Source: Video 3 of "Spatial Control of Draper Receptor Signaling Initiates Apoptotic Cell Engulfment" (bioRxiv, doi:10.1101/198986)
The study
The authors transfect cultured Drosophila S2 cells with Draper, a fly receptor for engulfing dying cells. They replace the dying cell with beads or flat glass carrying a lipid bilayer that contains phosphatidylserine (PS), a lipid exposed on dying cells, and study how the receptor starts signalling.

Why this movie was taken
It looks at Draper together with two candidate downstream proteins at the cell surface. One S2 cell expresses Draper-GFP (receptor), Shark-TagBFP (a kinase with two SH2 domains) and Crk-mCherry (an adapter with one SH2 and two SH3 domains). It was allowed to settle on a flat supported bilayer with 10% PS. TIRF microscopy shows only about 200 nm next to the glass, so the view is the underside of the cell. Single panel, apparently a merge of the three channels; the paper's text does not say which display colour is which protein. One frame every 15 s, clock in min:sec, 00:00 to 03:00. Scale bar 5 µm.

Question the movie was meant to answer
Where are Draper, Shark and Crk relative to one another at the surface facing the bilayer, and does their distribution change over time?

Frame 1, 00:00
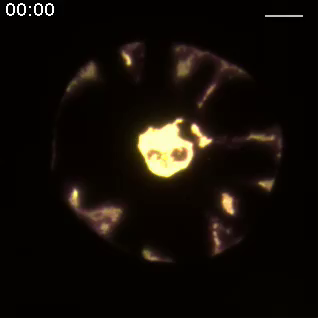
Draper spans the S2 cell's plasma membrane and recognises PS, the lipid that marks dying cells. From other work in fly glia, Src42A phosphorylates an ITAM in Draper's tail, Shark binds that site, and a complex of Crk with Mbc and dCed-12 acts further downstream to remodel the cytoskeleton for engulfment [PMC5303877]; Crk's SH2 domain probably brings it to phosphotyrosine. Here the PS bilayer stands in for the corpse, but it is flat and cannot be swallowed, so the cell can only spread over it. The movie asks whether kinase and adapter gather where the receptor does.

The cell has already landed and spread to about 30 µm, so time zero is not first contact. Its labelled proteins are concentrated in a central patch about 7 µm across, with gaps inside it and a fragment beside it, and in weaker wedges and streaks near the rim. Mixed signal in most of these places suggests the proteins share the same contacts, though the centre is too saturated to judge their proportions. The dark zone between probably includes membrane arched beyond TIRF's reach, so the patches may reflect close adhesion as well as receptor clustering. Binding and phosphorylation are not directly visible.

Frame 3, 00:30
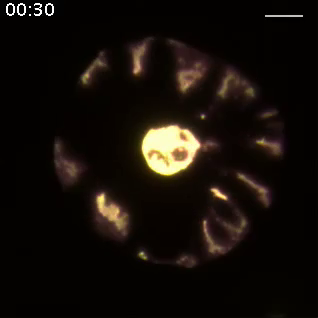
The cell is carrying several of its peripheral clusters toward its centre, which probably makes the large central patch a collecting point. On one flank, two pieces join into a single dense cluster whose centre shifts about 1.4 µm inward, mostly because the outer piece is drawn in; weaker signal stays behind at the rim. A compact rod on the opposite flank advances faster, about 1.7 µm, and a long spoke toward the patch shrinks to a dot near it. Other streaks shift less or stay put, while new wedges appear along the rim. The fragment beside the central patch fuses with it, narrowing the gap between them to a small hole and rounding the patch.

The cell's outline barely expands, so spreading alone does not explain this. About 3 µm/min fits actin flowing rearward from the edge and dragging receptor-rich contacts with it, as proposed for Fc receptor clusters in macrophages on bilayers [PMC4789268]. Actin is unlabelled here, though, and membrane zippering onto and peeling off the bilayer could contribute. The moving clusters keep mixed signal, suggesting that the proteins travel together. The merge's proportions differ between strong inner edges and faint rim membrane, but cannot be assigned to individual proteins. The patch's two older holes persist, perhaps where membrane stays off the bilayer.

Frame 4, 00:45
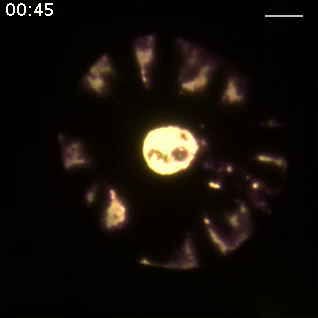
The cell keeps gathering its receptor-rich contacts inward, but unevenly, which suggests local pulling and peeling rather than one uniform sweep. A small rod beside the central patch shortens and moves about 1.3 µm toward it, roughly 5 µm/min, while the dense flank cluster barely advances and instead draws into a compact body with a tapered tip. In one broad wedge, signal collects into an inner crescent, leaving weak membrane toward the rim. Rearward actin flow still fits, with bonds to PS perhaps slowing some clusters.

A neighbouring streak breaks into small spots along a faint trail, probably as membrane peels off the bilayer and leaves only its firmest contacts. At the bottom rim the cell instead strengthens its contact: a thin strip that already linked two spots brightens, and one end grows into a wedge.

The central patch loses its pointed corner and rounds up, as if under tension, but no large cluster reaches it yet. Compacted clusters keep mixed signal, so the three proteins show no obvious separation.

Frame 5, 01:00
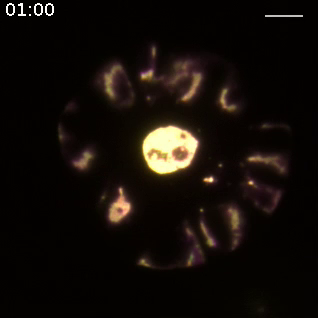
The cell is condensing its broad peripheral contacts into narrow bands, probably because actin pulls on them while membrane peels away around the firmest PS attachments. At the top, one wedge shrinks to a bar about 2.4 µm farther inward, still tethered by a thread toward the rim. Neighbouring wedges become crescents and a loop, and the contact margin there draws back. The opposite flank's curved contact splits into two streaks, while nearby rim membrane makes new contact, so the cell is not simply retracting everywhere. The dense flank cluster again creeps less than 1 µm, suggesting stronger anchoring or weaker pull.

The rod and a nearby spot approach the centre by about 1 µm. A faint dot beside the central patch disappears as the corner there sharpens, perhaps by joining it; the returning corner weakens my earlier idea that tension was rounding the patch. Its holes stay put.

The condensed bands remain mixed. Slight fringes could reflect movement between channel exposures, so they do not establish protein separation.

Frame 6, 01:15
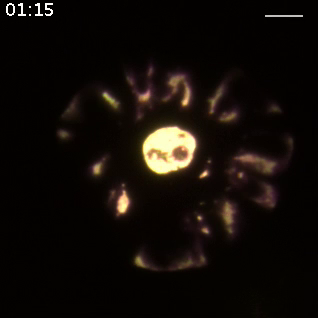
The cell keeps pulling its outer contacts inward and condensing them, while laying down fresh membrane at the rim. The top bar advances about 2.8 µm in 15 s, now held by two threads toward the rim. That is roughly 11 µm/min, so my earlier "few µm per minute" is too slow for the fastest contacts. Peeling or zippering membrane probably adds to actin flow here, since a contact boundary can move faster than the proteins within it.

The neighbouring loop collapses into a single short bar, and a streak on the opposite side breaks into spots, both consistent with membrane lifting around firm attachments. The dense flank cluster advances only about 1 µm, narrows and sheds a dot from its tip. At the bottom rim, a broader band of contact forms.

The central patch loses its corner again, with no visible large fusion. Most contacts remain mixed, although the collapsed bar's channel balance differs; channel-to-channel motion could contribute.

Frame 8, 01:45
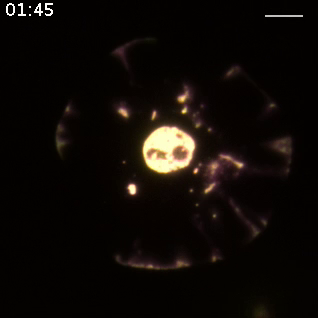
The cell is at its sparsest grip on the PS surface and has begun to rebuild it: compacted clusters keep moving inward while fresh arcs of membrane land at the rim. The arcs are separated by wide gaps and occupy only about a third of the edge, but one at the top lies about 3 µm beyond the drawn-back margin, so that edge probably lifted or retracted, then re-extended.

The dense flank cluster moves about 1 µm per 15 s and shrinks from about 5 to 2 µm². The top bar loses its threads and slows from roughly 8 to 3 µm/min near the centre, so the dense cluster's pace now looks typical of compact contacts, weakening my case for special anchoring. Discrete bodies keeping their identity as they move favour real transport, probably by actin, although they lose area on the way.

Other contacts fragment; one left-flank cluster fades to a dot, so membrane probably peels away before some material arrives. No large cluster joins the saturated central patch. Since 00:15 the patch has contracted by about a sixth in area, with a smooth edge, which revives the idea that tension compacts it; peeling at its border is an alternative.

The collapsed bar looks mixed again, arguing against lasting protein separation there, although the new top arc's proportions differ.

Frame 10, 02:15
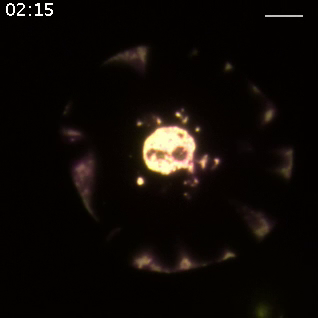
The cell is completing part of its inward transport: the rod followed since 00:00 touches the central patch by 02:00 and then becomes a spur on its edge, after travelling about 6.5 µm at an average of roughly 3 µm/min. It is the clearest delivery since 00:30 and supports the patch as a collecting point. The patch, which had been contracting, now widens slightly.

The other inner contacts shrink into a ring of spots around it. The collapsed bar, now a dot, slows from about 7 to 4 µm/min as it nears the centre. The top bar dwindles to a spot at the patch's edge, and the crescent beside it breaks in two. Material is therefore probably being lost from TIRF's reach, or dispersing, as well as transported. The dense flank cluster still moves about 3 µm/min but gets smaller.

At the rim, contact spreads again, and some contacts slide sideways. The top wedge travels about 2–3 µm along the edge, a new left wedge slides the opposite way around the cell, and the bottom contacts barely shift, which rules out simple whole-cell rotation. Local waves of protrusion and adhesion are my guess.

Most inner clusters remain mixed, with no lasting separation. Broad wedges look differently proportioned inside than along their outer edges, but the proteins cannot be assigned.

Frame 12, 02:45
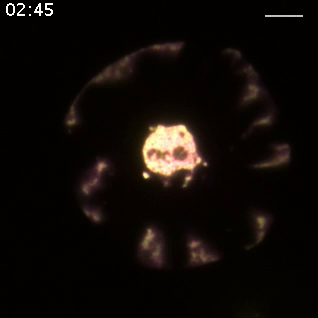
The cell is delivering its inner clusters to the central patch, which grows back to about its starting area, near 39 µm². Spots above the patch reach its edge as small spikes by 02:30, then merge into it, leaving its upper margin scalloped. The dot left from the collapsed bar also reaches the edge. The right-hand pair moves in at about 3 µm/min, and its nearer member joins the edge. Spots below condense into an attached spur, which frames a notch in the patch's lower margin. The dense flank cluster slows from about 3 to 1 µm/min and stops just short. Broken-up contacts can therefore still be delivered, although this cluster has dwindled to about 1 µm², so loss or lifting on the way is also real.

Outside, the cell starts another round. Its upper-left rim forms an arc by 02:30 that then thickens inward. The bottom contacts lengthen inward about 3 µm as the rim strip linking them vanishes, and the left wedge moves inward and splits. Protrusion followed by actin-driven flow and peeling fits best.

The clusters stay mixed, with no lasting separation. The patch's channel balance shifts, but rim contacts keep theirs while dimming, so general fading that lets one display channel drop out of saturation first is the simplest reading; saturation still hides any gain in protein.

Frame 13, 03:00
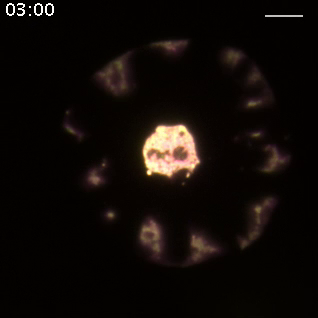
The cell is finishing one delivery while still making new contacts. The dense flank cluster, which had stalled just short of the central patch, now sits on its edge as a knob, so it has crossed most of the cell's radius in three minutes, shrinking greatly on the way. The right-hand spot is gone and the corner there has sharpened, so it probably joined too. The lower spur instead breaks into two pieces, so attachment is not always followed by smooth fusion.

Farther out, the upper-left arc loses its linking strips and one part thickens inward into a wedge. A left rim streak condenses into a dot about 2 µm away, mainly inward, and contacts on the right flank rearrange into separate short bars. The bottom strip that vanished by 02:45 re-forms faintly, which supports repeated protrusion, peeling and actin-driven flow.

Over three minutes, distribution changes greatly, but mixed signal persists in rim contacts, moving clusters and patch. Draper, Shark and Crk therefore probably travel together, although without a membrane marker, close adhesion could account for part of the shared pattern.

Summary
Draper on the S2 cell binds PS that stands in for a corpse. From other work, its phosphorylated tail binds Shark, and Crk acts in a pathway that remodels the cytoskeleton [PMC5303877]. The cell cannot swallow flat glass, so it repeatedly extends, grips and pulls. At 00:00 it is already about 30 µm wide, with a 7 µm central patch rich in labelled protein and weaker contacts at the rim. By 00:30 clusters move inward and a neighbouring fragment fuses with the patch. From 00:45 to 01:15 broad wedges condense into bars and spots, most moving about 3–5 µm/min and the fastest about 11. Rim contact falls to about a third of the edge by 01:15–01:45, then returns as fresh arcs land, while the older ring of spots closes on the patch. A rod followed from 00:00 arrives at 02:00, most of the ring by 02:45 and the dense flank cluster at 03:00, much reduced; others fade or break up. Rearward actin flow, with membrane peeling around firm attachments, is the likely engine. Actin is not labelled here, but in the paper's Draper–Lifeact movie (Video 4) similar rim wedges contain actin.

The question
Largely answered: Draper, Shark and Crk probably share the same contacts and move inward together. The three display channels vary together across the contacts outside the patch in every frame (r about 0.90–0.99), more tightly than Draper and Lifeact do in Video 4 (0.2–0.7), and no separation lasts. New rim contacts show mixed signal in the first frame they appear, so no recruitment delay is resolved at 15 s. Their distribution clearly changes, as peripheral clusters form, compact and travel inward, many reaching the patch (00:30, 02:00–03:00). However, the merge does not identify each protein, and display colours built from shared channels could raise the correlations, so I cannot show that every cluster holds all three or in what ratio. Saturation hides proportions in the patch, and close adhesion alone could brighten all three. The movie shows neither binding nor phosphorylation.

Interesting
1. The central patch contracts from about 40 to 34 µm² (00:15–01:45), then regrows to 39 µm² as clusters arrive (02:00–02:45). Tension or edge peeling may shrink it, and deliveries may refill it. In the Draper-only movie (Video 2) a smaller patch shows no sustained growth over 25 min, so gain and loss may balance. Its late mottling and changed channel balance are probably general fading out of saturation, because rim contacts keep theirs. Confidence: high for area, moderate for refilling. Test with separate, unsaturated channels and FRAP.

2. The patch's two older holes keep their positions throughout while its edge remodels. Membrane may be held off the bilayer there, or the bilayer may have defects. Confidence: high for persistence, low for cause. Test with a membrane dye, a labelled bilayer and interference reflection microscopy.

3. Rim contacts are lost, re-form and slide sideways in opposite senses (01:15–03:00), suggesting local waves of protrusion. Confidence: moderate for renewal, low for waves. Test by imaging LifeAct with the receptor at short intervals, inhibiting Rac or Arp2/3, and comparing PS-free bilayers and signalling-dead Draper.

